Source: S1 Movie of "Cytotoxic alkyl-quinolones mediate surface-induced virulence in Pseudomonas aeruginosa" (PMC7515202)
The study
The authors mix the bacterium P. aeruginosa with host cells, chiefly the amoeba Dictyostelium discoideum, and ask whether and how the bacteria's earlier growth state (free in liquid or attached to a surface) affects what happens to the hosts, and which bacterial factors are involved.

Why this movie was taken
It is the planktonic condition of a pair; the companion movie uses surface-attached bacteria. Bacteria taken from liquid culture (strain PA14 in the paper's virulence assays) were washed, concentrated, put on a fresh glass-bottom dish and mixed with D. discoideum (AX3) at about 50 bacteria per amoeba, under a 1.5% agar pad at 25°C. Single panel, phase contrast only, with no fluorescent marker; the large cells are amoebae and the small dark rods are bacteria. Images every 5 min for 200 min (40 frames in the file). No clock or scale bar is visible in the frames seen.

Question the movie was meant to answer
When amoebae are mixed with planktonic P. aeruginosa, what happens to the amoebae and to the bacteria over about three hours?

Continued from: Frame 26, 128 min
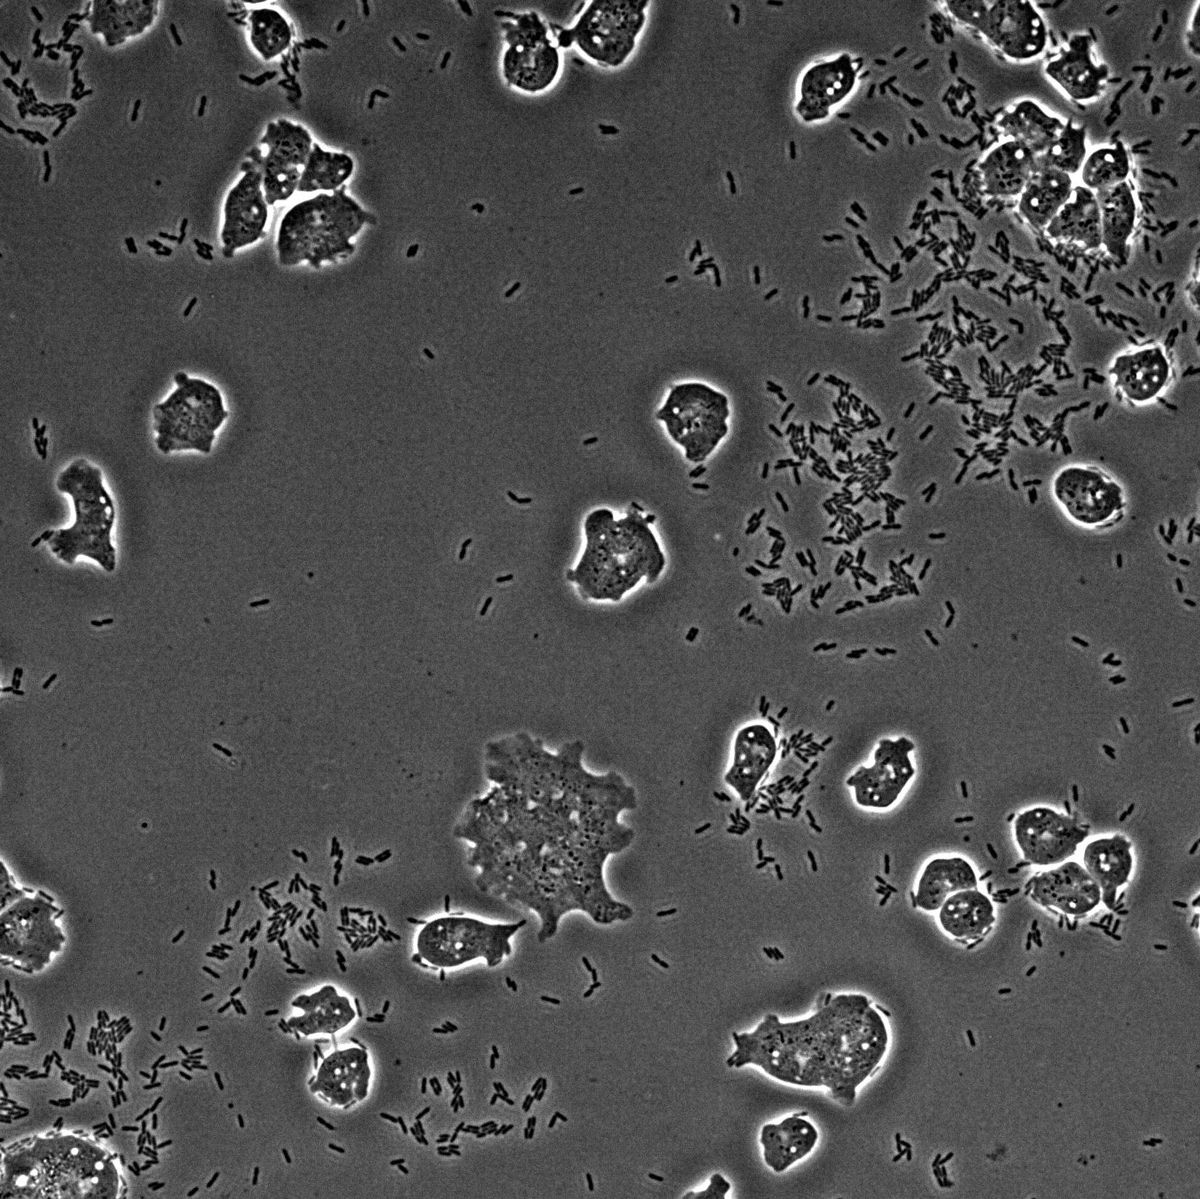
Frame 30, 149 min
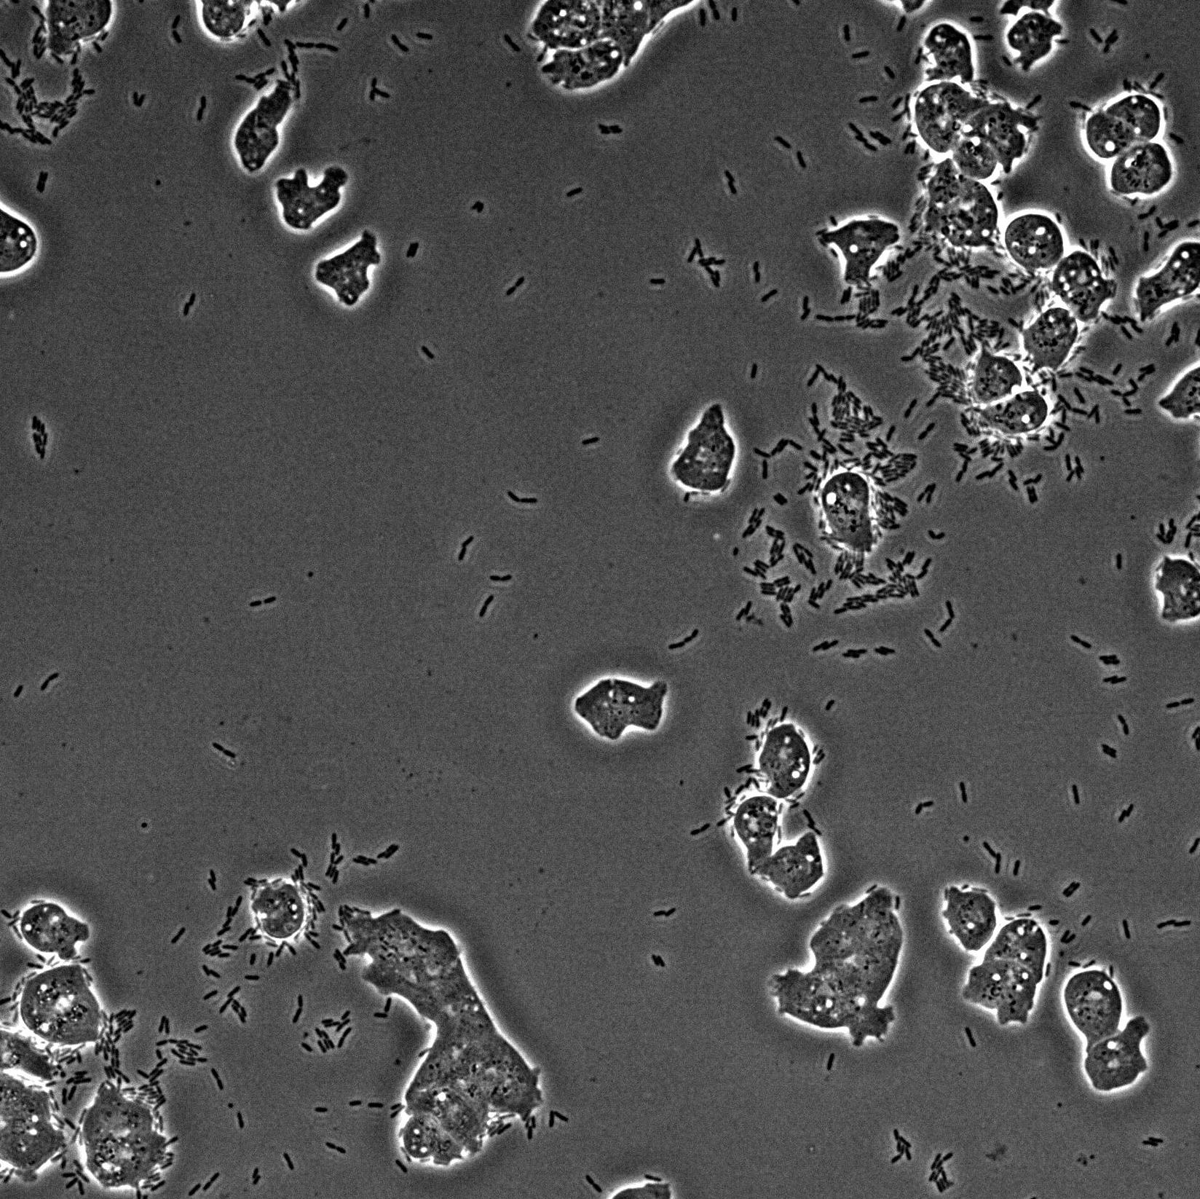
The amoebae now close on the dense lawn from several sides and keep multiplying as they feed. One cell entered its lower patch by 138 min and sits ringed by rods at 149 min. Two others met at the right margin and now join the packed front as a chain. Rods beside these cells lie in tight, angled arrays; some of this comes from growth of side-by-side sisters, but rods packed against moving cells are probably being pushed aside as well as eaten.

Elsewhere, amoebae crossed a second small patch of rods in the upper left from 133 min and have left bare ground there. The giant has also crawled off the patch left unproven at 128 min, exposing almost no rods, so uptake there is now likely.

An amoeba in the middle of the field, near the lawn, became a spiky oval at 133 min and two cells by 138 min, and its daughters crawled apart. An upper-left cell repeated this by 149 min. The large lower-right cell also rounded at 133 min but respread undivided, so rounding alone doesn't predict cytokinesis. I see no lysis.

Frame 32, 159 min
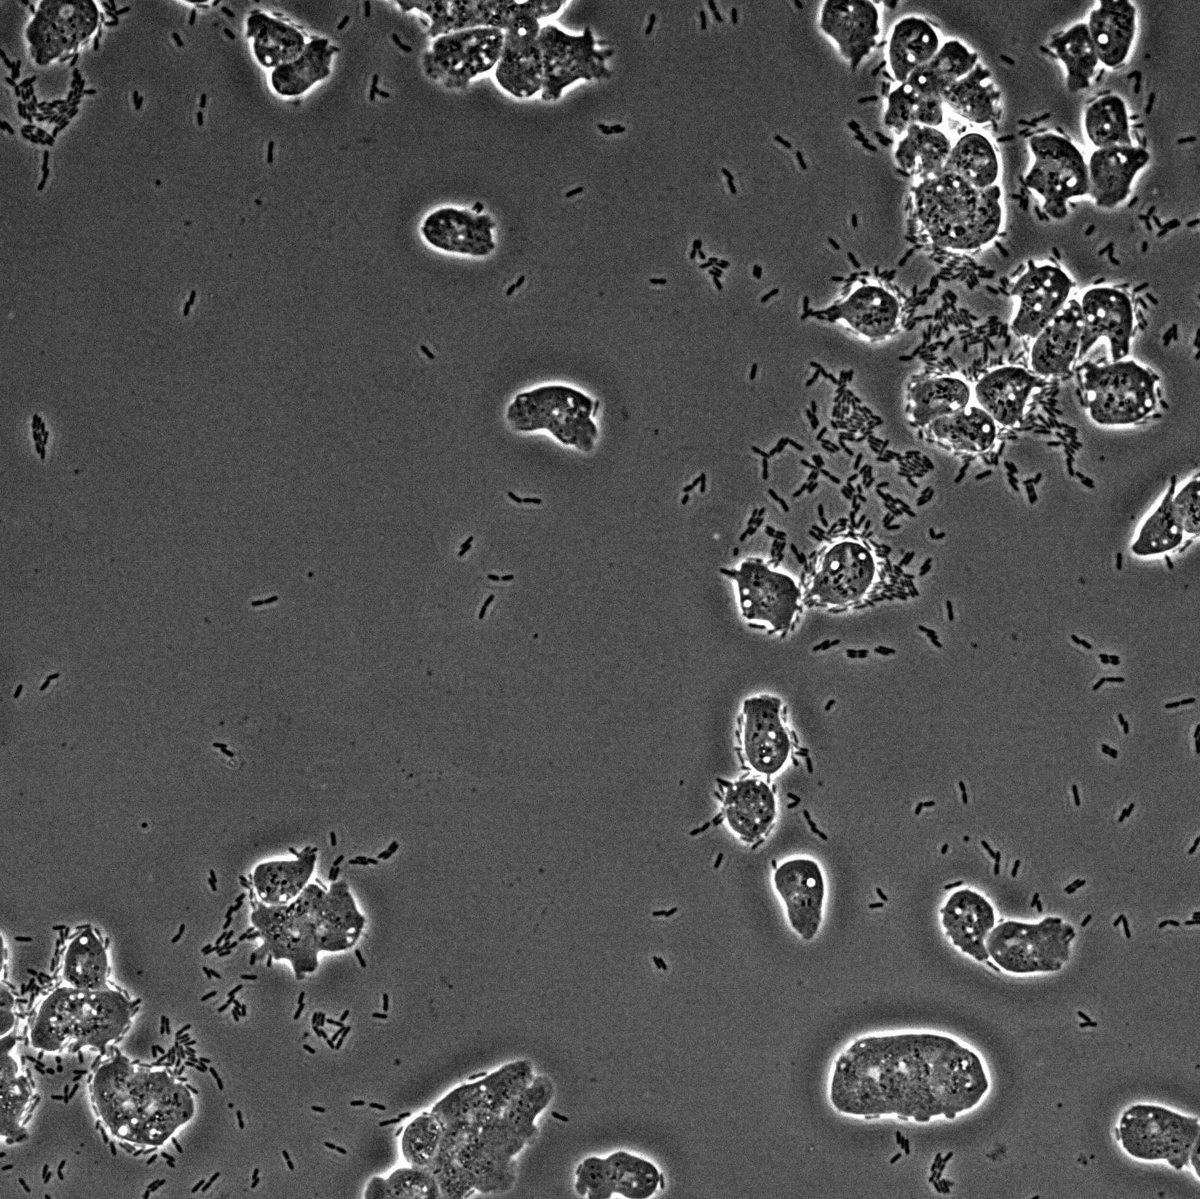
The amoebae keep feeding, but in the densest rods they push prey aside as well as eat it. The cell inside the lower lawn patch has crawled outward, and its footprint isn't bare: rods remain there, while others are packed into a tight arc beside it. Crowding or slowing uptake could explain this; the still-moving, ruffled cell gives little sign of poisoning.

Meanwhile the giant has torn apart. Its waist was a thin thread by 154 min, and by 159 min the upper part crawls free, pressed against the cell among the lower-left rods. Both halves stayed ragged and spread, without mitotic rounding, so opposed traction probably split them.

Of the two daughters born in the middle of the field by 138 min, one reached the lawn's lower edge and the other crawled away, so attraction to bacteria isn't uniform. The large lower-right amoeba has become a smooth oval with short spikes, perhaps entering mitosis, though it respread after rounding before. I see no lysis, and isolated rods that escape grazing go on lengthening slowly.

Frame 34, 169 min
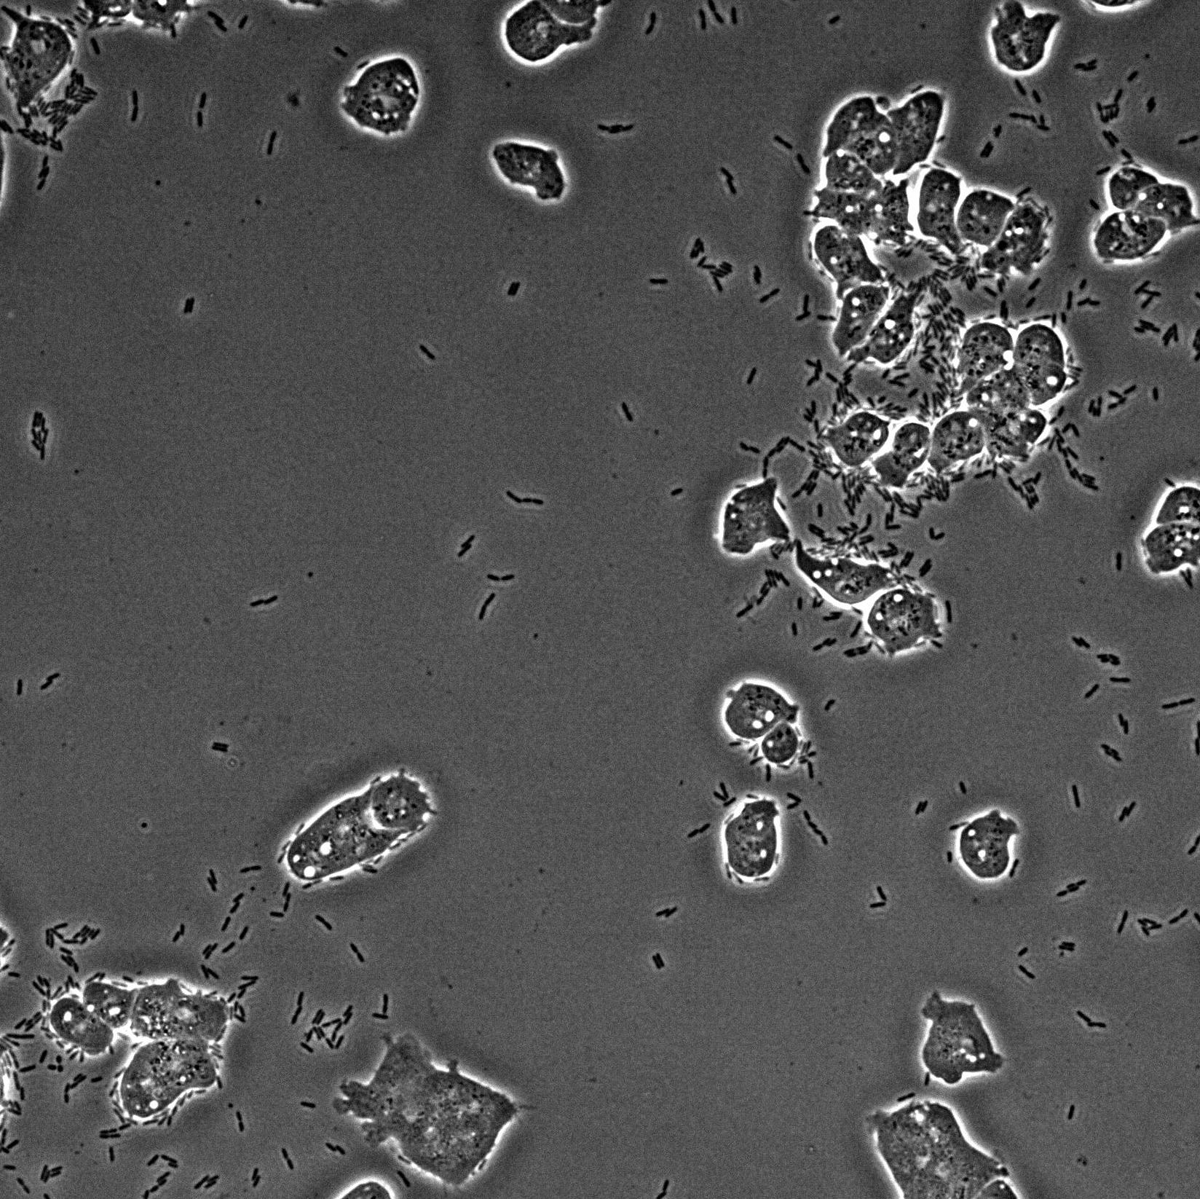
The amoebae are closing around the last dense lawn, and rods are being both eaten and herded. The upper group has extended down one side to meet a row of cells below, while rods between the groups are packed into tight, aligned bands with gaps beside them. Phase contrast can't show how many were ingested. A middle amoeba, probably the one that had crawled away, crossed bare ground straight to the lawn. Dictyostelium is known to chase bacterial folate (PMC5969738), but one track cannot prove chemotaxis.

Below the lawn, the middle cell of a column, round and spiky at 159 min, was two small, similar cells by 164 min, fitting cytokinesis. One daughter now presses against its upper neighbour; the other is no longer distinct, perhaps hidden against the lower cell.

The large lower-right oval respread by 164 min, apparently undivided, which weakens the case for mitosis. The giant's upper part and its companion have left many rods uneaten. I see no lysis. The bacteria are alive and growing where they escape: isolated rods that were single at 103 min are now doublets at the same sites.

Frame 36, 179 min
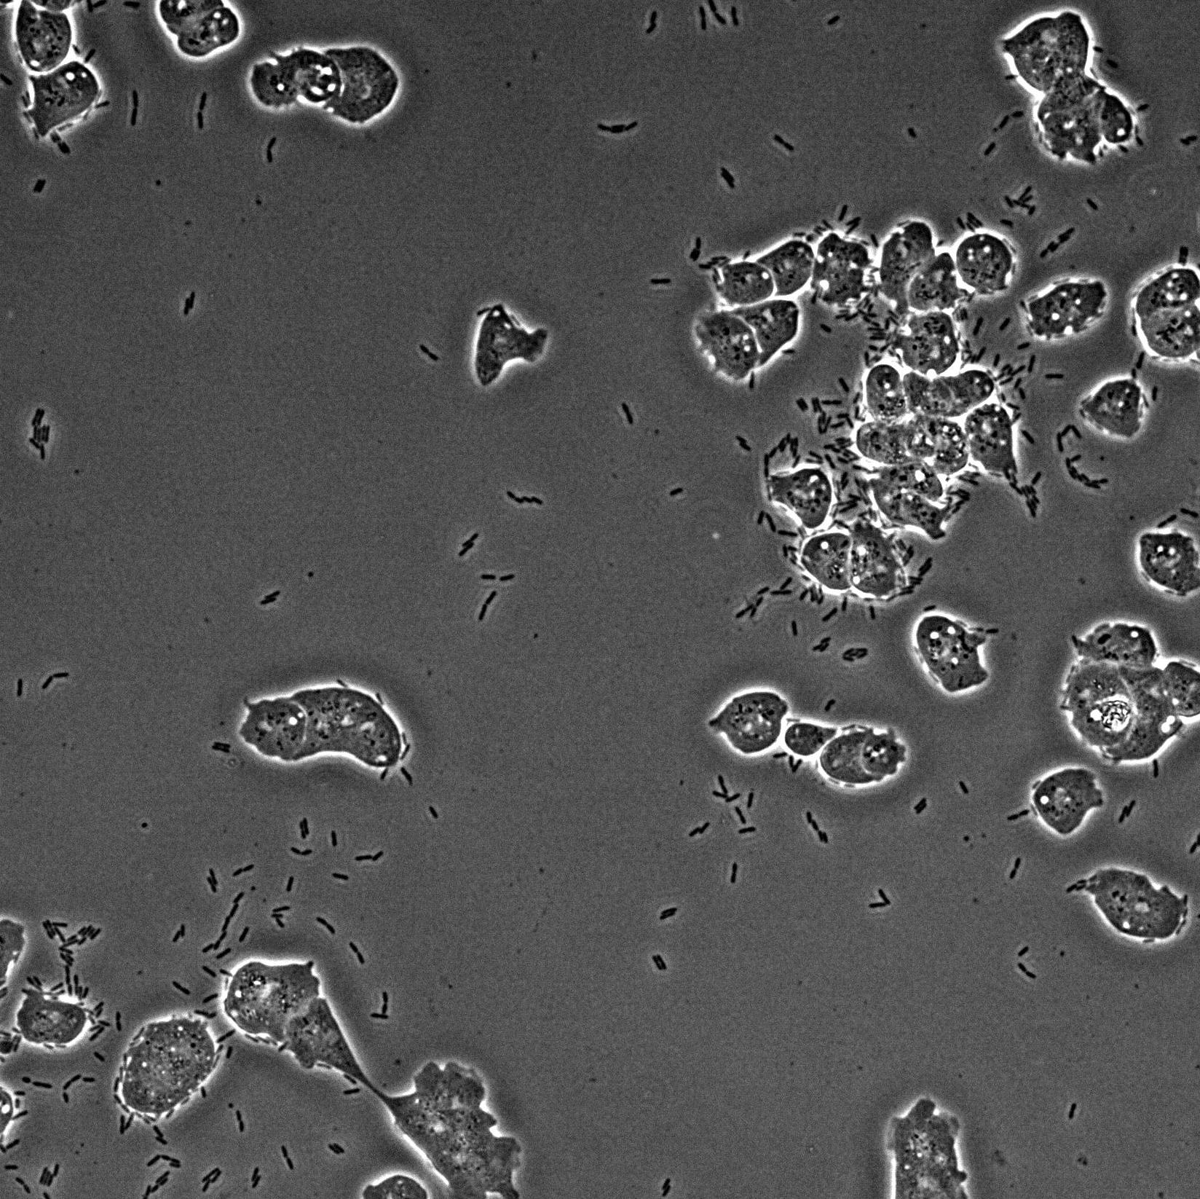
The amoebae have overrun the last dense lawn. By 174 min the upper and lower groups had met, shutting the banded rods into small pockets; by 179 min cells fill most of that space and rods remain mainly as fringes around and between them. Several upper cells have already crawled out onto sparser ground. Much of the loss is probably ingestion, but rods lying against or under cells hide the final tally.

Clearing is not complete everywhere: the elongated pair in the lower middle left a few rods in its footprint as it crawled away, perhaps carried on its flanks and shed. The remaining giant half stretched toward a rod patch by 174 min, and its lobe now covers that patch, tied to the body by a thin neck like those that broke earlier.

A cell entering from the right holds a large, bright granular inclusion, perhaps a phagosome or engulfed debris. I see no lysis, and isolated rods out of reach keep growing slowly.

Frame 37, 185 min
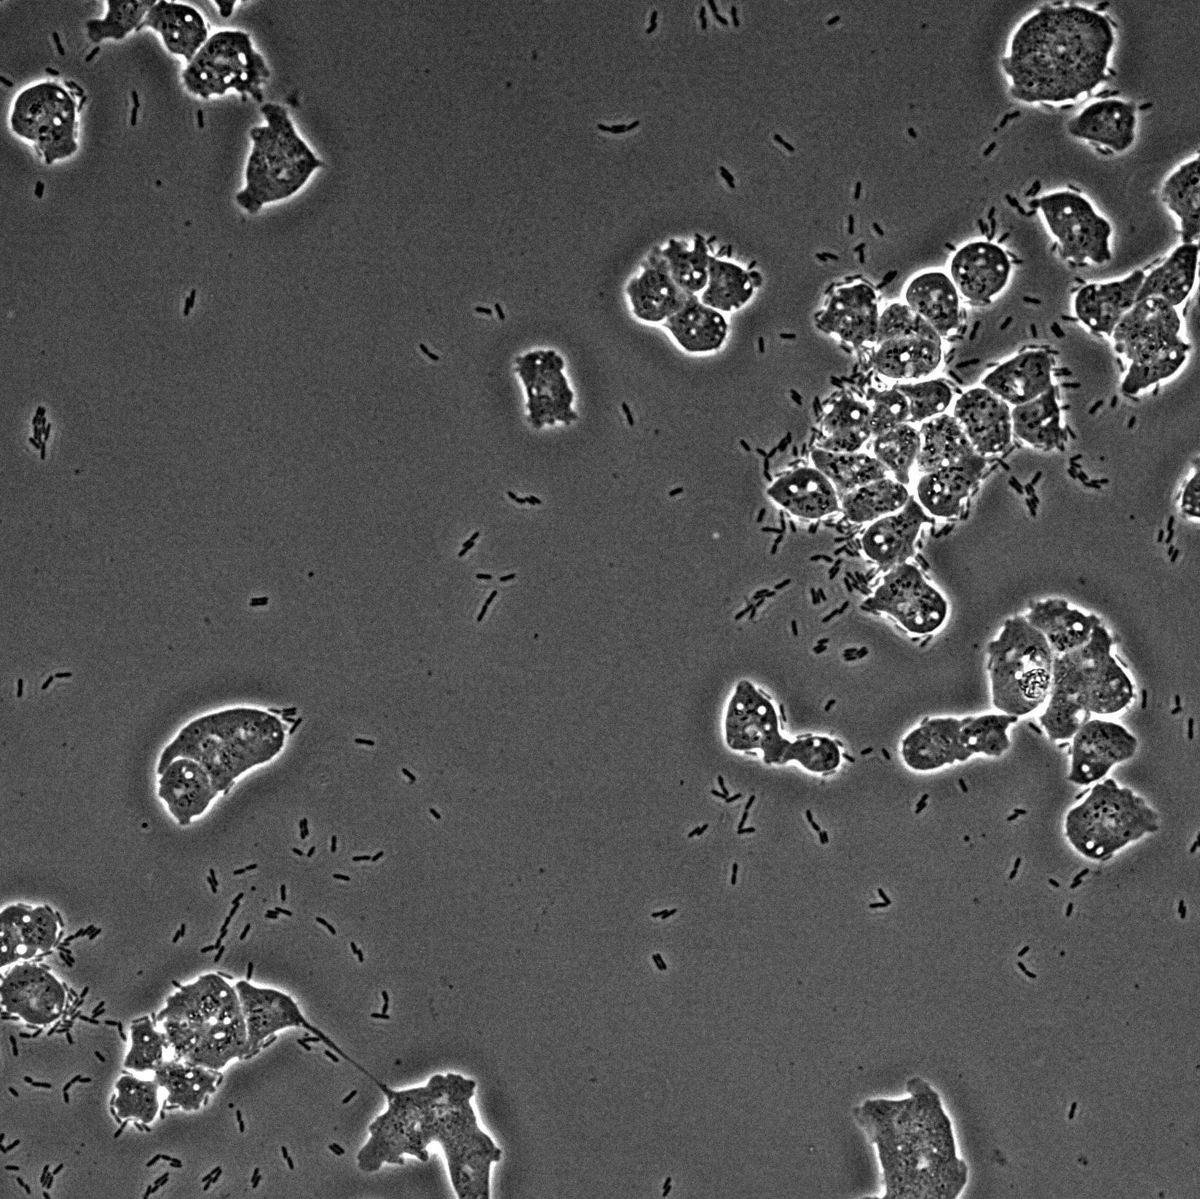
The amoebae are still dividing while they mop up the lawn. In the lower left, the large oval that at 179 min was fringed with short spikes and lacked bright vacuoles has given way to at least three small, ruffled cells meeting at bright gaps, probably by multipolar cytokinesis; a crowded neighbour could hide another daughter. At the upper right, two joined lobes, probably one cell, have drawn into a spiky disc whose bright vacuoles are gone. The giant looked like this before dividing, so mitotic entry is likely, but no furrow shows.

The remaining giant half and its lobe are pulling apart, their neck now a long, unbroken thread, and the rod patch the lobe had covered is bare, so it was probably eaten. Over the former lawn, amoebae have packed tighter, leaving rods mainly as outer fringes, while four cells have crawled onto sparse ground. The granular inclusion has travelled with its moving host, supporting an internal location. I see no lysis, and isolated rods keep growing slowly.

